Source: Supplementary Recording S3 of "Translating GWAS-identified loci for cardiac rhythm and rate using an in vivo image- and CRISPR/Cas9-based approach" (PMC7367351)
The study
The authors target zebrafish orthologues of human candidate genes for heart rate and heart rate variability with multiplexed CRISPR/Cas9, then film the atrium of live, intact F1 embryos at 2 and 5 days post-fertilization and score heart rate and rhythm.

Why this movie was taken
It is an example recording from the imaging screen, probably of a 5-day embryo. The genotype of this individual is not given. The embryo carries Tg(acta2:GFP), which labels smooth muscle cells (green) and is used to make the heart visible. The embryo was briefly anaesthetised with tricaine, oriented automatically in a capillary and imaged with a 40x objective by widefield fluorescence. Single panel. Original recordings lasted 30 s at 152 frames/s; the file contains many repeated frames, so its real timing is uncertain. No clock or scale bar.

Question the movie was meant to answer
What are the shape and the movement of the atrium in this embryo over the recording?

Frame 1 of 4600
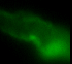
The system is the beating heart of a live, probably 5-day-old zebrafish embryo. At this age the heart has two main chambers: venous blood enters the thin-walled atrium through the sinus venosus, crosses the atrioventricular canal into the thicker ventricle, and leaves through the bulbus arteriosus. In zebrafish, pacemaker cells at the venous inlet start each beat, gap junctions carry the depolarization through the atrial muscle, and calcium entry shortens the wall. The screen asks whether disrupting candidate human heart-rate genes changes the rate or regularity of this cycle; this embryo's genotype is not given.

The acta2:GFP reporter makes the heart wall visible. It is known as a smooth-muscle marker, so the wall signal probably also reflects promoter activity in embryonic heart muscle. Here two faint walls enclose a broad, dimmer interior, which fits an elongated atrium with an open, blood-filled lumen, probably relaxed or filling. One wall bends inward at a brighter focus, perhaps the atrioventricular junction, where tissue is thicker or folded. The strong, diffuse signal beyond it is probably ventricle or bulbus lying out of focus, so its brightness need not mean higher expression. A single frame cannot establish the phase of the beat, its rate or its rhythm.

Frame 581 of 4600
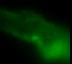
The heart beats about twelve times in this interval, so the small shift between its ends is mostly a difference in phase. In each beat the bright focus and the out-of-focus chamber move together away from the inlet, return within about a third of the cycle and then rest. The excursions come about every 51 frames, or three per second at the nominal frame rate, as is usual for embryonic zebrafish hearts. The interval ends as one peaks, so the focus lies nearer the chamber and the opposite wall shows a clearer notch facing it. This modestly supports reading the region as the atrioventricular junction.

The muscular chambers are mechanically coupled, so ventricular shortening or filling probably pulls the junction and neighbouring wall. The atrium stays open through every beat.

Both walls at the venous end also tilt together, toward the side bearing the focus, about seven times. These tilts are slower and less regular than the beat, so they probably have another source. The brief brightness changes affect the whole field and are illumination flicker, so they report neither focus nor expression.

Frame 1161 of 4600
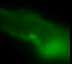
The heart continues at the same pace, about eleven beats, and the interval ends in the resting part of a cycle. The junction therefore lies back toward the atrium, with the bright focus on the venous side, the out-of-focus chamber returned and the opposite wall smoothed. That wall is notched when the junction is pulled forward and flatter when it rests, so it changes shape with the beat and the heart does not simply shift.

A likely cause is a changing balance of pull between the coupled chambers: ventricular shortening can draw the atrioventricular junction toward the ventricle, and relaxation lets it return. The space between the focus and the opposite wall never closes, so strong atrial contraction is not seen in this plane.

The venous end also keeps tilting toward the focus-bearing side, about seven times. Seven tilts to eleven beats means that they are not locked one to one, so this movement is probably imposed from elsewhere.

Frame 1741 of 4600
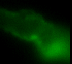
The heart beats about eleven more times, and the interval ends as the junction reaches another forward peak. The bright focus then sits nearer the out-of-focus chamber, which has also moved away from the atrium. The opposite wall regains its notch, leaving a rounded bulge between this bend and a shallower one toward the inlet. The lumen does not close.

Because notch and forward junction recur together, the two are probably mechanically linked, for example by ventricular shortening pulling on the junction. The notch also appears when the focus lies toward the venous side, during the slower tilting of the whole venous end. Two movements can thus fold the same wall, which explains why a single pull never accounted for it.

One of these tilts is clear early in the interval: both walls at the venous end shift briefly toward the focus-bearing side and recover. The walls travel together, so the atrium is carried and not squeezed. About seven such tilts occur here against eleven beats, so they are not a phase of the heartbeat.

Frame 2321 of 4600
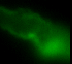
The heart beats about twelve more times, and the interval ends just after an excursion, with the junction back and the venous end at its farthest swing. The bright focus and out-of-focus chamber have returned toward the inlet. Both atrial walls there now lie displaced in the same direction, away from the focus-bearing side, and relax slowly through the rest of the cycle. The venous end thus follows the junction with a short lag, probably as it rebounds or is loaded by inflow.

The gap between the focus and the opposite wall hardly changes, so most of this is the heart being carried along, with little active shortening visible. The opposite wall's notch softens and sharpens again, with both the beat and the slower tilting of the venous end.

Under these quick movements, the resting heart has crept toward the inlet since frame 1, by more than half the distance of one beat's excursion. This drift is too slow to be cardiac and probably reflects the embryo settling. The atrium remains open through every cycle, and no pause occurs.

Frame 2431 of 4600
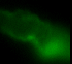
The heart completes two beats, and each carries the junction forward and back in a brief swing. The bright focus moves toward the out-of-focus chamber, returns within about 20 frames, rests, and repeats about 52 frames later. The chamber travels equally far in both swings. The focus seems to go less far the second time, perhaps because a tilt of the heart is starting. At nominal speed the spacing is roughly three beats per second, and the brief swing with a long rest fits beat-driven pulling on the coupled chambers.

Both atrial walls also swing together toward the focus-bearing side at the venous end, early in the interval and again at its close, while the lumen stays open. Neither tilt falls on a junction swing: one comes before the first and the other after the second. The tilts therefore follow a separate, slower rhythm, and ventricular pull is unlikely to cause them.

No strong squeeze appears at any phase, so weak or out-of-plane atrial shortening is more likely than a missed contraction.

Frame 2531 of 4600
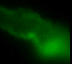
The heart beats twice more, 51 frames apart. The bright focus and the out-of-focus chamber move together away from the inlet, return and nearly hold, then swing again by a similar amount and recover. If the nominal 152 frames/s holds, this is close to three beats per second, within the usual embryonic range, and it continues the spacing of the previous beats.

The venous end does not simply follow the junction. Its walls begin the interval tilted toward the focus-bearing side while the junction is back, stay near their place during the first swing, and tilt again with the second. The two tilts are about 80 frames apart and the two beats 51, so the second tilt meets a beat only by coincidence. A slower movement, separate from the heartbeat, is the better explanation; it could come from neighbouring tissue, but its source is outside the view.

The lumen stays open through both beats, so strong atrial shortening is still not seen.

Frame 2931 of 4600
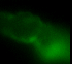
The heart keeps beating without a pause: about eight junction swings, one every 51 frames, each of similar size. Between swings the heart rests in nearly the same position and shape, so widely spaced views can make it look still.

The large shift at the end comes from two movements meeting. A beat peaks as the slower venous tilt also peaks, so both atrial walls move together toward the side bearing the bright focus, the venous end most, and the out-of-focus chamber is carried away from the inlet. The gap between the walls hardly changes, so the atrium is carried and tilted, with no strong squeeze. Four earlier tilts in the interval fall at other points of the beat.

Local bending accompanies the shift. The venous-end wall flattens and gains a small brighter patch, the opposite wall's notch sharpens, and the junctional focus becomes oblique. Folding tissue, or tissue turning through focus, could produce these changes; valve movement is possible but unresolved.

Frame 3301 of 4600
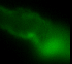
The heart recovers within about 10–20 frames from the displacement that ended the last interval, as expected when a beat and a tilt end together. The junctional focus and out-of-focus chamber move back, both atrial walls tilt back, most at the venous end, and the gap between them is almost unchanged. The venous-wall patch smooths into an oblique band, which supports tissue folding or turning through focus over a stable local accumulation of reporter.

The heart then beats about seven more times at an unchanged spacing of about 51 frames. Each swing takes the junction toward the out-of-focus chamber for a short part of the cycle, sharpens the opposite wall's notch and gives way to a longer rest. This brief-swing, long-rest pattern explains why the heart can look nearly motionless when seen only now and then.

Four further tilts of the venous end come about 80–90 frames apart. Some fall near a swing and others in the rest between beats, so they keep their own time. The lumen stays open throughout.

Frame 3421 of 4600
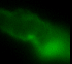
The heart beats twice, about 51 frames apart, while the venous end tilts once and begins to tilt again. The first tilt follows the first beat so closely that they overlap: both atrial walls swing toward the focus-bearing side, the junctional focus turns oblique, the opposite notch sharpens and a small patch appears on the venous wall. This repeats the shape that ended the interval before last, when beat and tilt also overlapped, so the shape marks their meeting and is not a fixed phase of the heartbeat.

The second beat comes with the venous end nearly untilted: the junction and chamber move forward and return, and the opposite wall notches again. The final tilt starts in the rest after that beat, so the chamber stays on the venous side and the notch is softer. The same venous movement at two different points of the beat is good evidence for a separate rhythm.

Both movements are brief, lasting about 20 frames. The lumen stays open, so strong atrial shortening is still not seen.

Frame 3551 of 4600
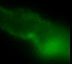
The heart beats three times, about 51 frames apart, and its two ends move in a recognisable order within each beat. The junctional focus and the out-of-focus chamber swing forward together and return. As they return, both walls at the venous end swing away from the focus-bearing side, then relax slowly until the next beat. The venous end lags the junction by about 8–10 frames, or roughly 60 ms at nominal speed, perhaps because ventricular pull and atrial filling load the two ends at different times.

The third swing is as large as the others at the chamber, so no weak or missed beat is shown. The spacing still gives roughly three beats per second.

Two tilts toward the focus-bearing side interrupt this order: the tail of one at the start and another before the third beat. They partly cancel or exaggerate the beat's own venous movement, which makes successive cycles look unequal. The lumen stays open; the interval ends with both walls shifted the same way and the opposite notch sharper.

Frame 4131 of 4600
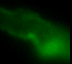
The heart beats about eleven times at the same pace, so the apparent single slow rocking cycle is a string of different beats caught at creeping phases. Beats come every 51 frames. Views nearly two beats apart each land slightly earlier in the cycle, so a brief swing is spread into a slow advance and return.

Within each real beat, the junctional focus and out-of-focus chamber advance away from the inlet and return. The venous end follows, tilting away from the focus-bearing side just after the junction peaks and relaxing before the next beat. This lag again supports the two ends moving out of phase, probably through ventricular pull and inflow.

The venous lumen narrows slightly as the junction advances, by less than a tenth of its width, while the part beside the junction widens a little just after. This could be weak shortening of the atrial wall, or the atrium being drawn out lengthwise by the ventricle. The lumen remains open at every phase, with no strong squeeze. About seven slower tilts are superimposed.

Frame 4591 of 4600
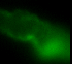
The heart keeps beating to the end of the recording, about nine times here and still every 51 frames. Each beat moves the focus and the out-of-focus chamber forward together, by nearly the same amount each time, and sharpens the opposite wall's notch, again fitting pull at the junction. No swing is weak or missing, so the rhythm stays regular.

At the last frames both atrial walls tilt toward the focus-bearing side, most at the venous end, where the small wall patch reappears and the focus turns oblique. The last beat is already over and the out-of-focus chamber is at rest, so this tilt belongs to the slower movement. The patch and oblique focus go with the tilt, whatever the phase of the beat.

The atrium is an elongated, open chamber that is pulled, tilted and locally bent in every beat. Its visible width changes by less than a tenth. Contraction must therefore be weak in this plane or directed out of it; it is unlikely to have been missed between views.

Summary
The atrium receives venous blood and passes it through the atrioventricular canal to the ventricle. From other work, pacemaker cells at the inlet start each beat, and electrically coupled muscle carries it onward. Here acta2:GFP outlines an elongated atrium with an open lumen, joined at a bright wall focus, probably the atrioventricular junction, to an out-of-focus chamber.

The heart beats about 90 times, every 51 frames. In each beat the junction and out-of-focus chamber move away from the inlet and return within about a third of the cycle, and the venous end follows with a short lag. A second movement tilts both walls toward the focus-bearing side about every 83 frames. It is not locked to the beat; near frames 2931 and 3340 the two overlap and give the largest shifts, and at 4591 the tilt comes alone. The resting heart also drifts slowly toward the inlet, by slightly more than one beat's excursion in all. No phase shows strong atrial narrowing.

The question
The movie answers this for one plane. The atrium is elongated, with two thin walls around an open lumen; one wall bends inward at the bright focus, and the other carries a bulge and a notch that sharpens as the junction moves forward (frames 1, 1741, 2531, 4591). It mostly rocks, tilts and bends locally. The venous lumen narrows by less than a tenth as the junction advances.

The rhythm is regular: intervals between beats are 51 ± 1.5 frames, with no pause or dropped beat. At nominal speed this is about 3 beats per second, or 178 per minute. The true frame rate is uncertain, so the regularity is firmer than the rate. Contraction strength cannot be judged from one plane.

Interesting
First, the atrium moves without an obvious squeeze, although the beats were sampled at all phases; in another embryo of the same study a rounded chamber visibly shrinks at every beat. Contraction could be weak, under residual tricaine or because of genotype, or directed out of plane. I am unsure. Imaging calcium and wall motion in 3D in sibling controls would separate these.

Second, two rhythms share the heart. The 51-frame beat has a venous lag of 8–10 frames, perhaps because inflow and ventricular pull load the two ends at different times; embryos with a silent ventricle would test this. The 83-frame tilt carries both walls together, which suggests an outside push. Breathing movements are rare and irregular in young larvae at normal oxygen [PMC9923008], so they are not an obvious source. A wider view including jaw, gut and fins would find it. I am confident of the two rhythms, not of their causes.

Third, reporter signal concentrates at the junctional wall throughout. It could mark thicker or folded muscle, or cells with higher transgene activity. This transgene stays on in heart muscle where native acta2 RNA is not detected [PMC3940907], so acta2 in situ would not settle it. Confocal imaging with myocardial and canal markers, plus gfp in situ hybridization, would distinguish these.

